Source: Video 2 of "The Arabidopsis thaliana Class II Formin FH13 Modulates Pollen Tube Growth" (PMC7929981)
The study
Formins are proteins that nucleate actin filaments. The authors study FH13, a Class II formin of Arabidopsis thaliana, in pollen and pollen tubes, using T-DNA insertion mutants and plants carrying fluorescently tagged FH13, with pollen germinated in vitro on solid medium.

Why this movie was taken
It is part of the description of where tagged FH13 is found inside living pollen tubes. It shows one growing pollen tube from an fh13-1 (T-DNA insertion mutant) plant line carrying FH13-Venus under the native FH13 promoter. Green is FH13-Venus fluorescence, overlaid on the bright-field image (grey). Companion movies show the same construct in wild type and an FH13-YFP overexpression line. Single panel; the paper describes spinning disc confocal imaging with a 100x objective for this localization work. 8 frames, printed clock 0 to 65 s (about 9 s apart if evenly spaced). Scale bar 10 µm.

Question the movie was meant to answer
How is the FH13-Venus signal distributed within a growing fh13-1 pollen tube, and does that distribution change over time?

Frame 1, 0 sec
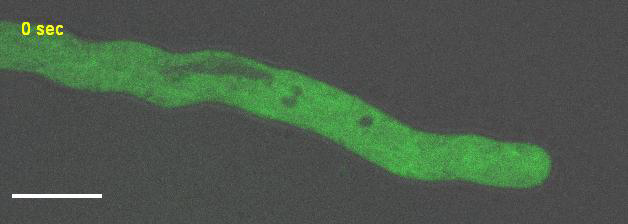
A pollen tube is a single cell that elongates only at its tip, where secretory vesicles fuse and deliver membrane and wall material. In angiosperm tubes generally, long actin cables in the shank carry organelles toward the tip and back by myosin-driven streaming, while finer, rapidly turning-over actin near the apex helps control where vesicles fuse. Formins nucleate these filaments. Class I formins usually span the membrane, whereas Class II formins such as FH13 carry a PTEN-like domain instead; in leaf epidermis tagged FH13 associated with the ER and with microtubules [PMC6982070], so it need not be purely cytosolic. Here FH13-Venus, driven by its own promoter in the fh13-1 mutant, reports where the protein sits and whether it moves as the tube grows.

At this moment FH13-Venus fills the cytoplasm diffusely right up to the rounded apex, roughly 30% stronger in the front part than in the rear shank, with no obvious filaments, apical cap or plasma-membrane rim. Some of that gradient may be focus or cytoplasm thickness. The protein is largely excluded from a long, narrow compartment in the shank, probably vacuole although nuclei of the male germ unit would also exclude it, and from round bodies about 1–1.5 µm across ahead of it, perhaps small vacuoles or other organelles. The tube is roughly 5–6 µm wide and looks intact; one frame cannot yet show growth or streaming.

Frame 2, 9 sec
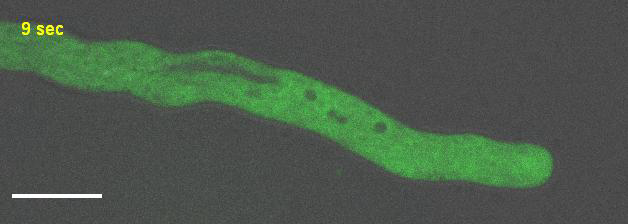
The cytoplasm is carrying or rearranging its organelles while FH13-Venus stays largely diffuse. The FH13-poor bodies in the mid-shank are now more numerous and differently arranged: one lies near the earlier pair, a close, elongated pair sits about 4 µm ahead of it, and another is about 1.5–2 µm tipward of where the front body was. A fainter pair also shows about 6–7 µm behind, beside the forward end of the long compartment. If the front body is the same one, it moved at about 0.2 µm/s, like the average reported for lipid droplets in Arabidopsis pollen tubes [PMC10346980]. With 9 s between frames, though, bodies could have been exchanged or come into focus, so neither speed nor net direction is secure. Actomyosin streaming is the likely driver.

Behind them the elongated, probably vacuolar compartment is more sharply outlined and reaches about 0.7 µm further forward, which fits a flexible tubular vacuole shifting through the optical plane. FH13-Venus fills the space around these compartments without forming rims on them, favouring a largely cytosolic pool. In the apical dome it is perhaps 10% stronger than just behind, barely above the patchiness of the front shank. The tip advanced by only 0.2 µm or so, too little on its own to establish growth.

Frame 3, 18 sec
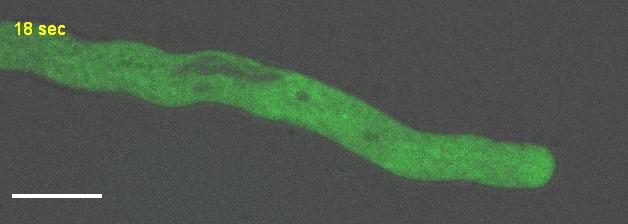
FH13-Venus is now modestly enriched in the growing dome: the last 3 µm of the tube is nearly 20% brighter than the cytoplasm just behind it, well beyond the roughly 4% patchiness of the front shank. It is a broad, off-centre cloud, not a membrane rim or filaments. The protein may be joining vesicles or ER gathered at the tip, or the dome may simply hold more accessible cytosol where large organelles are scarce; the movie cannot tell these apart. The cell seems to be elongating there, because the apex is another 0.2 µm or so forward while the shank outline stays put, about 1.5 µm/min.

In the shank, organelles keep rearranging. The close pair of FH13-poor bodies is gone from the plane. One body remains about 1 µm nearer the grain than the rear flanking position; the front one is about 1.5 µm from its earlier place, mostly across the tube, and blurred as if leaving focus. If these are the same bodies, they reversed or wandered rather than flowing steadily tipward, which suits short, irregular actomyosin-driven movements, though exchange remains possible. Another body has appeared beside the long compartment. That probable vacuole has become broader and less sharply bounded, consistent with reshaping or shifting in depth, and FH13-Venus occupies the vacated spaces as a mobile cytosolic pool would.

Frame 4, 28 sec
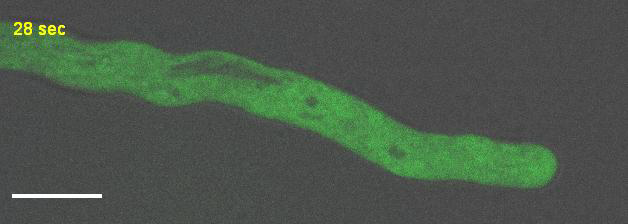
The tube keeps elongating: the apex is about 0.2 µm further forward while the shank outline holds, making slow tip growth of about 1.3–1.5 µm/min more credible. In the dome FH13-Venus is less concentrated than at 18 s, now about 10% above the cytoplasm behind it, so that enrichment has weakened while the tip went on advancing.

Organelles behind the tip shift tipward, but unequally. If identities hold, the rear FH13-poor body moved about 1.1 µm and the front one about 3.2 µm, roughly 0.12 and 0.35 µm/s. The body that lay beside the long compartment may meanwhile have gone the other way, since a similar one now lies about 3 µm grainward. Bulk flow would probably have carried them more alike, so the difference favours individual myosin-driven runs along actin, although any of these could be different bodies. The front one is sharper again, so its earlier fading was probably a change of depth. A faint elongated body has also appeared beside the rear one.

The probable vacuole keeps reshaping, with a thin layer of FH13-Venus-containing cytoplasm between it and the tube edge. FH13-Venus neither follows the bodies nor outlines tracks, so organelle movement in the shank occurs without visible FH13 recruitment there.

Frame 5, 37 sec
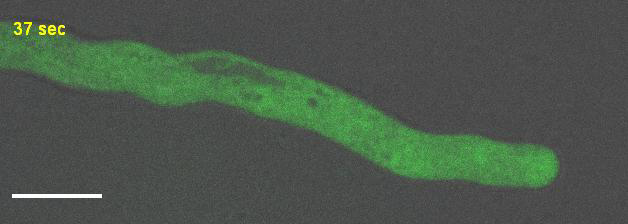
FH13-Venus concentrates again in the apical dome, where it is nearly 20% brighter than the cytoplasm just behind. It remains a diffuse cloud about 3 µm deep, without a rim or filaments. The rise from about 10% at 28 s suggests that the apical pool fluctuates, through varying vesicle or ER content, varying cytosolic volume or small shifts in depth, while the apex gains another 0.2 µm or so.

Further back, organelles behave independently. One FH13-poor body in the mid-shank has nearly paused, lying within about 0.3 µm of its previous position, while its neighbours change. The front body has gone, leaving at most a faint patch about 1 µm grainward, and the elongated body beside the paused one has also disappeared. A smaller body now lies next to it, and a faint close pair shows about 6–7 µm behind, at almost the same place as at 9 s, perhaps bodies returning to the plane. A pause amid this turnover fits intermittent actomyosin transport with local docking or tethering better than uniform bulk flow, though focus could account for several changes.

The probable vacuole now looks like linked lobes separated by FH13-Venus-containing cytoplasm, consistent with a tubular compartment constricting or bending out of focus; fission is not shown.

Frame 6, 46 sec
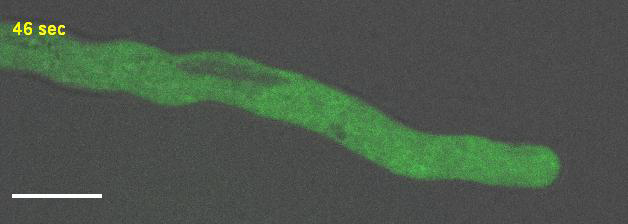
The apical concentration of FH13-Venus has largely dissolved: the dome is only about 5% brighter than the cytoplasm behind, against nearly 20% one interval earlier. Because the tip still advances by 0.1–0.2 µm, slow growth evidently does not need a steady apical excess of this protein, at least at this resolution.

The organelle that had paused in the mid-shank may still be there but out of focus, since a faint FH13-poor patch remains within about 0.5 µm of its position. A blurred, irregular body, perhaps two touching, now lies about 4 µm tipward against the opposite flank. It could be the paused body after a run at about 0.4 µm/s, but the remaining patch makes a different body, newly in the plane, at least as likely. The close pair near the probable vacuole has also gone from the plane.

The vacuole-like compartment again appears as one long, tapered profile, with its earlier gaps largely closed. This supports bending or constriction of a continuous tubule over lasting fission, although refusion cannot be excluded. FH13-Venus fills most vacated sites and shows no clear rim or tracks.

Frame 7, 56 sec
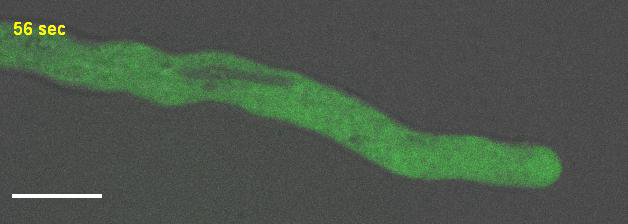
FH13-Venus is again a little concentrated in the dome, roughly 14% above the cytoplasm behind, as a diffuse patch with no rim. Its rise and fall between frames suggests a labile apical pool, whether carried by vesicles or ER or simply cytosolic. The apex advances about 0.2 µm, which strengthens the case for slow, continuous growth.

An organelle near the tube's flank seems to move tipward. If the FH13-poor body is the same one, it moved about 2 µm along the same side, roughly 0.2 µm/s. It is now smaller and rounder, so two touching bodies may have separated or one may have left focus. Keeping to one flank fits transport along cortical actin, though no filaments are visible to confirm it. Nearer the tip, a faint elongated body has appeared by the opposite flank, some 16–17 µm from the apex.

The vacuole-like compartment slims slightly while its forward end stays almost in place, so it is reshaping rather than being swept along in this interval. An FH13-poor patch adjoins its middle, close to where one lay at 18 s, perhaps a side lobe or a separate organelle passing through the plane.

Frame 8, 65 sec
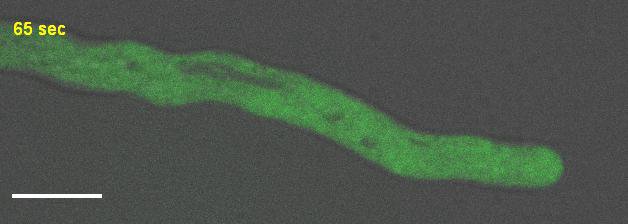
The flank organelle seems to keep its slow tipward run: if it is the same FH13-poor body, it moved about 1.4 µm (roughly 0.15 µm/s), slightly slower than before, while drifting inward. A larger body now lies mid-tube about 5 µm behind it, and another in the rear shank; their appearance within 9 s suggests continuing actomyosin-driven traffic, or entry into the focal plane. The faint elongated body ahead, near the opposite flank, has barely moved since 56 s, so neighbours still behave differently.

The probable vacuole's front end lies about 1 µm further grainward, and its profile looks split lengthwise by FH13-Venus-containing cytoplasm. The patch beside it is gone, again favouring either a flexible tubule that bends and reshapes or a passing organelle.

The apex gains roughly 0.2 µm, bringing the total to about 1.4 µm in 65 s, so slow growth now rests on the accumulated advance. FH13-Venus remains diffuse, about 10% stronger in the dome than just behind, after an apical excess that ranged from about 5 to 20% across the movie. The whole tube has dimmed by about a fifth since 0 s, most simply bleaching or focus drift rather than loss of protein. A small membrane-, microtubule- or actin-bound pool could still be hidden beneath this signal.

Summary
A pollen tube elongates only at its tip, where secretory vesicles fuse, while actin-based transport carries organelles through the shank. Formins nucleate actin filaments used in both. Here the apex advanced steadily but slowly, by about 1.4 µm between 0 and 65 s (about 1.3 µm/min), and the shank outline held.

FH13-Venus filled the cytoplasm from shank to apex throughout and was largely excluded from small bodies and a long, probably vacuolar compartment. Within the last 3 µm it formed a weak, diffuse excess that came and went: about 5% above the cytoplasm behind at 0 s, nearly 20% at 18 and 37 s, about 5% at 46 s and 10–15% afterwards. Overall signal fell by about a fifth, probably through bleaching or focus drift.

The bodies shifted between frames: two apparently moved tipward between 18 and 28 s, one nearly paused by 37 s, and a flank body seemed to run tipward from 46 to 65 s at about 0.2 µm/s. Nine-second gaps leave these identities uncertain. These speeds match actomyosin-dependent lipid-droplet movement in Arabidopsis tubes [PMC10346980], though actin was not labelled here. The long compartment looked lobed at 37 s, tapered at 46 s and split lengthwise at 65 s, as a flexible tubule would when bending. FH13-Venus refilled vacated spaces.

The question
FH13-Venus is distributed diffusely through the cytoplasm of this fh13-1 tube, up to the apex, with organelles excluded and no visible filaments or membrane rim. It is about 20–30% stronger in the front part than in the rear shank, which focus or cytoplasm thickness could partly explain. The distribution does change modestly: the apical dome gains and loses a slight excess (compare 18 and 37 s with 0 and 46 s), and gaps move with the organelles. Focus drifts steadily in one direction, so it does not readily explain this rise and fall.

The movie answers the question well for the bulk protein and only partly for the apex. The fluctuation is small and seen in eight compressed frames of one tube, without a free-Venus control, so specific recruitment is not shown. The companion wild-type tube is also diffuse, with an apical level that varies at least as much, so nothing here is peculiar to fh13-1. The overexpression tube shows streaks and a stronger front signal, so comparable imaging can reveal structure when it is bright enough. A dim membrane-, microtubule- or actin-bound pool could be hidden, and changes within 9 s would be missed.

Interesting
1. FH13-Venus rose and fell in the apical dome without a matching change in tip advance. It may ride on apical vesicles or ER, or cytosolic volume in the optical plane may vary. Confidence is moderate for the fluctuation and low for the cause; ratio imaging against free mCherry with a vesicle marker, at 1 s intervals, would test it.

2. The larger FH13-poor bodies stayed about 15 µm or more behind the apex, although some moved tipward. Apical actin is thought to bar large organelles from the tip [PMC7744591], but small ones could be unresolved and the sample is small. Faster imaging with organelle and Lifeact markers, with and without low-dose latrunculin B, would test it.

3. The long compartment reshaped while its middle crept roughly 1–1.5 µm tipward, about as far as the tip advanced. A flexible tubular vacuole could do this, but part of it might be the male germ unit, which travels in the apical region of growing tubes [PMC8062503]. I am fairly sure of the reshaping, less of the creep, and not of identity. Tonoplast, nuclear and sperm markers, then actin or myosin disruption, would separate these.

4. FH13-Venus filled vacated sites without visible delay, suggesting a mobile soluble pool. Either most FH13 is not filament-bound, or the Venus is partly cleaved from it. Confidence is moderate for mobility and low for the cause; FRAP against free Venus, immunoblotting and TIRF imaging of the cortex would test it.

